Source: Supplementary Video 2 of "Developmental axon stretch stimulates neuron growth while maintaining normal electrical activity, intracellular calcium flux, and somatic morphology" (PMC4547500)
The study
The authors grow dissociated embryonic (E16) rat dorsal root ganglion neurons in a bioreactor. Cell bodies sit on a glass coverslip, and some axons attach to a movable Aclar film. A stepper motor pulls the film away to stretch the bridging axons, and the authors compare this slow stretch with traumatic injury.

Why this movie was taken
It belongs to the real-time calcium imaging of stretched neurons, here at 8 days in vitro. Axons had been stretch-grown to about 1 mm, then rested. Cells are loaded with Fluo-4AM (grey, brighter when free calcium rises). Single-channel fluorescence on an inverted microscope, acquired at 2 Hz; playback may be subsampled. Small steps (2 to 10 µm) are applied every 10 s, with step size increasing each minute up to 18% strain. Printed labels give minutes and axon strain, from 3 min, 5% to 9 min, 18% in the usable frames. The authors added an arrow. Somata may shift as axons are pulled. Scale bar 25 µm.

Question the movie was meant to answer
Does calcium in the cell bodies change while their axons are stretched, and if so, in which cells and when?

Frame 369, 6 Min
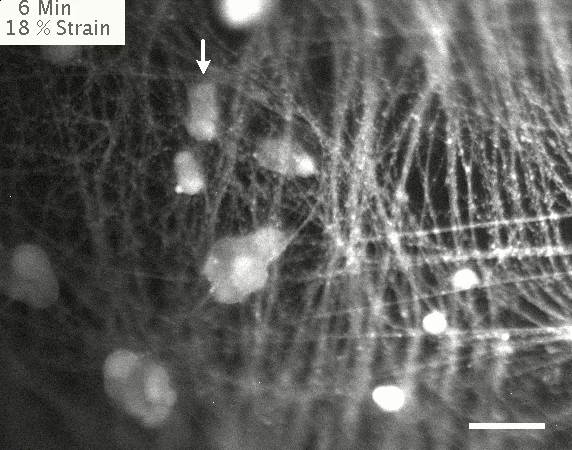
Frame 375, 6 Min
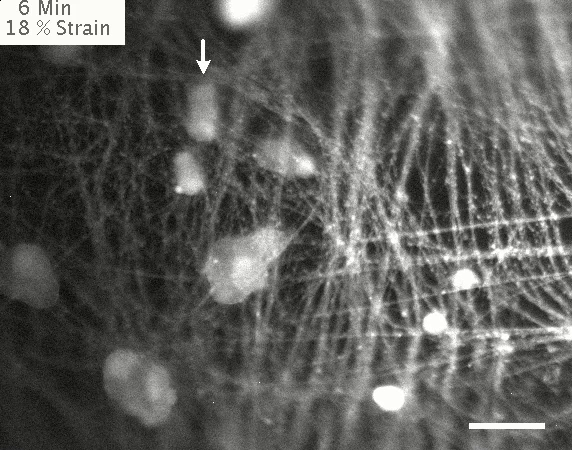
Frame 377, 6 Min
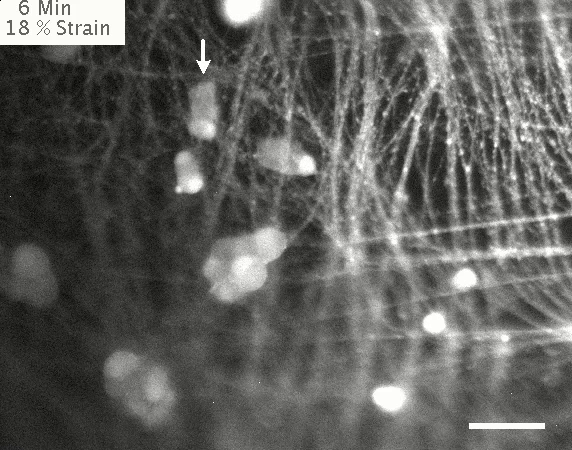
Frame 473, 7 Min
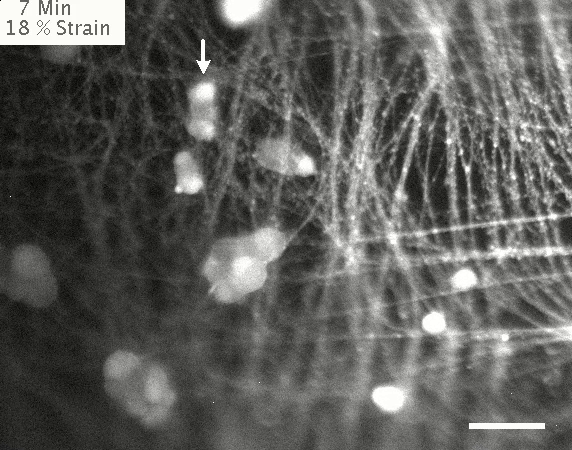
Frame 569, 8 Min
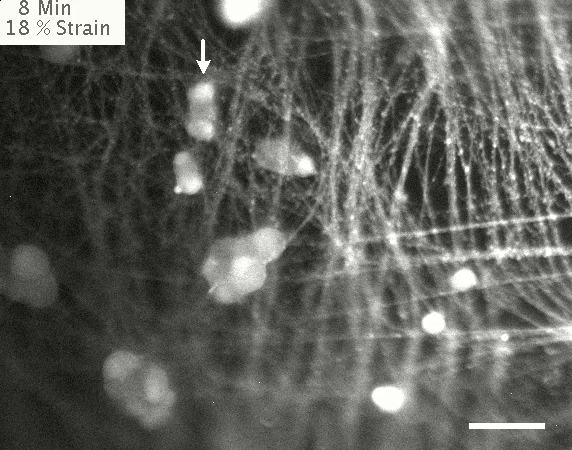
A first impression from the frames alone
Fluo-4 rises in one end of a body about 19 µm long and stays there for over a minute. Seen: the arrow-side end is dim at frames 377-395, begins to brighten around 417-439 and is bright and partly clipped by 461-473. The middle changes little, and the opposite, already bright end does not follow. The neighbours and large somata show no matching rise. Established: buffered calcium normally spreads along a cell this short within tens of seconds. Inference: this is either two closely pressed cells (neuron and glia, or two small cells) or one cell with sustained local entry, store release or an organelle-rich pole. A Fluo-4 signal from loaded organelles or local swelling is also possible. If it is two cells, the 'somatic response' may not belong to a neuron with a stretched axon at all.

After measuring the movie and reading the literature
One cell in a clump lights up slowly
In one of one arrowed bodies, the glow at one end is most likely a whole small cell in a clump having a slow calcium rise, an event the authors already describe, also saw without stretch, and left out of their analysis.

What cannot be tested comes first: there is no membrane, nuclear or cell-type dye and no unstretched control movie, and this is one event in one body.

The brightening is real. Of 11 regions followed in this movie only the arrow end rises; the other 10, including the rest of the same body, stay within 5% above baseline. It starts at frame 413, takes 21 seconds to climb, at least doubles, stays above half-maximum for about 105 seconds and has lost 63% of its height when the movie ends. Focus does not explain it: the step near frame 377 moved the neighbour too and came 15-18 seconds earlier.

Of the reader's alternatives, a clump of cells fits best. The added light is a disc whose inner edge stays within a pixel in 7 of 7 time windows and is as sharp as its outer edge, while the middle gains at most 2-4%. A simple diffusion estimate, without extrusion, predicts the middle should follow within seconds. The authors number 10 neurons inside the two large clumps of this same field. In the injury movie, 3 of 13 regions, all small cells, switch to a sustained bright state one at a time while touching ones hardly change; one did so before the injury.

Some measurements weigh against certainty. A dark dip lies at the later boundary before the rise in three sets of frames, but not in defocused frames 1-140, and the lower neighbour has a similar dip. The outline shows no waist. The injury-movie cells are heavily clipped. I therefore put a separate cell at about 0.85, with another 0.04 for one lying above or below.

Seen: a confined, slow Fluo-4 rise. Untested: cell type, mechanism and any link to stretch. The movie's bar and that of Fig 3C differ about twofold, so size cannot separate glia from small neuron. Fig 3C does not number this body, though the text counts it among stretch-grown neurons, so the reader's doubt about its identity stands unresolved.

The paper already reports this event: a wave in a single cell for over two minutes, one or two such cells per culture, also in controls, omitted from analysis. Onset is 65-70 seconds after the last visible displacement, nearer minute 7 than the stated 6. Its figures do not plot the wave, and Figs 1 and 9 and the strain graphic add nothing on it. The nearest other work opened, on zebrafish satellite glia, has much shorter microdomains. What is left as new is a detail of geometry, so interest is low.

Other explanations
1. One continuous cell with entry or release held at one pole: about 0.07. For: smooth outline without a waist; dip not specific. Against: flat, fixed, blur-limited edge for nearly 3 min, at most 2-4% in the middle. Strong extrusion could confine calcium, but should give a decaying profile.
2. Organelle-rich pole or swelling bleb: about 0.03. For: intensity alone cannot exclude it. Against: disc size and position constant while intensity rises and falls.
3. Separate cell lying above or below, not beside: about 0.04. For: widefield image. Against: disc fits the outline and meets the earlier dip (weak).
4. Focus or motion artefact: about 0.01. Against: focus steps are abrupt and shared; neighbour slope -0.015.
5. Glia, small neuron or failing cell, within the best reading: undecided. 63% recovery by the end argues against simple lysis.

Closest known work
Nearest, opened: PMC4547500 (source). Same event, called a single cell; left over is only the clump geometry and fixed boundary, which is a description, not a new phenomenon.
PMC10564127 (passages opened): zebrafish DRG satellite glia with isolated, simultaneous and microdomain transients, Piezo1-sensitive. Same: single ganglion cells with spontaneous, mechanically sensitive calcium events. Differs: in vivo, identified glia, microdomains about 12 s.
PMC11727817 (passages opened): Fluo-4 AM loads glia preferentially in brain slices and shows slow large glial transients. Differs: brain, hundreds of ms to seconds.
PMC10060658 (passages opened): evoked astrocyte oscillations up to 20 s. Weak.
PMC10090399 (abstract only): rapid stretch injury of DRG neurons. Other searches gave nothing closer.

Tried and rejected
- Focus as cause: explains only a small shared step near 377.
- Drift: residual under 2 px after frame 283.
- Clipping hiding spread: unclipped windows show the same edge.
- Slow spread: slopes about 1%.
- Pre-existing dip as proof of two cells: downgraded to supporting, since a neighbour has a similar dip and defocused frames lack it.
- Small size as proof of glia: dropped; movie and Fig 3C bars disagree about twofold for the same field (my estimate).
- Positive control: the same ROI method in Video5 detects shared brief rises at injury and later single-cell sustained ones.

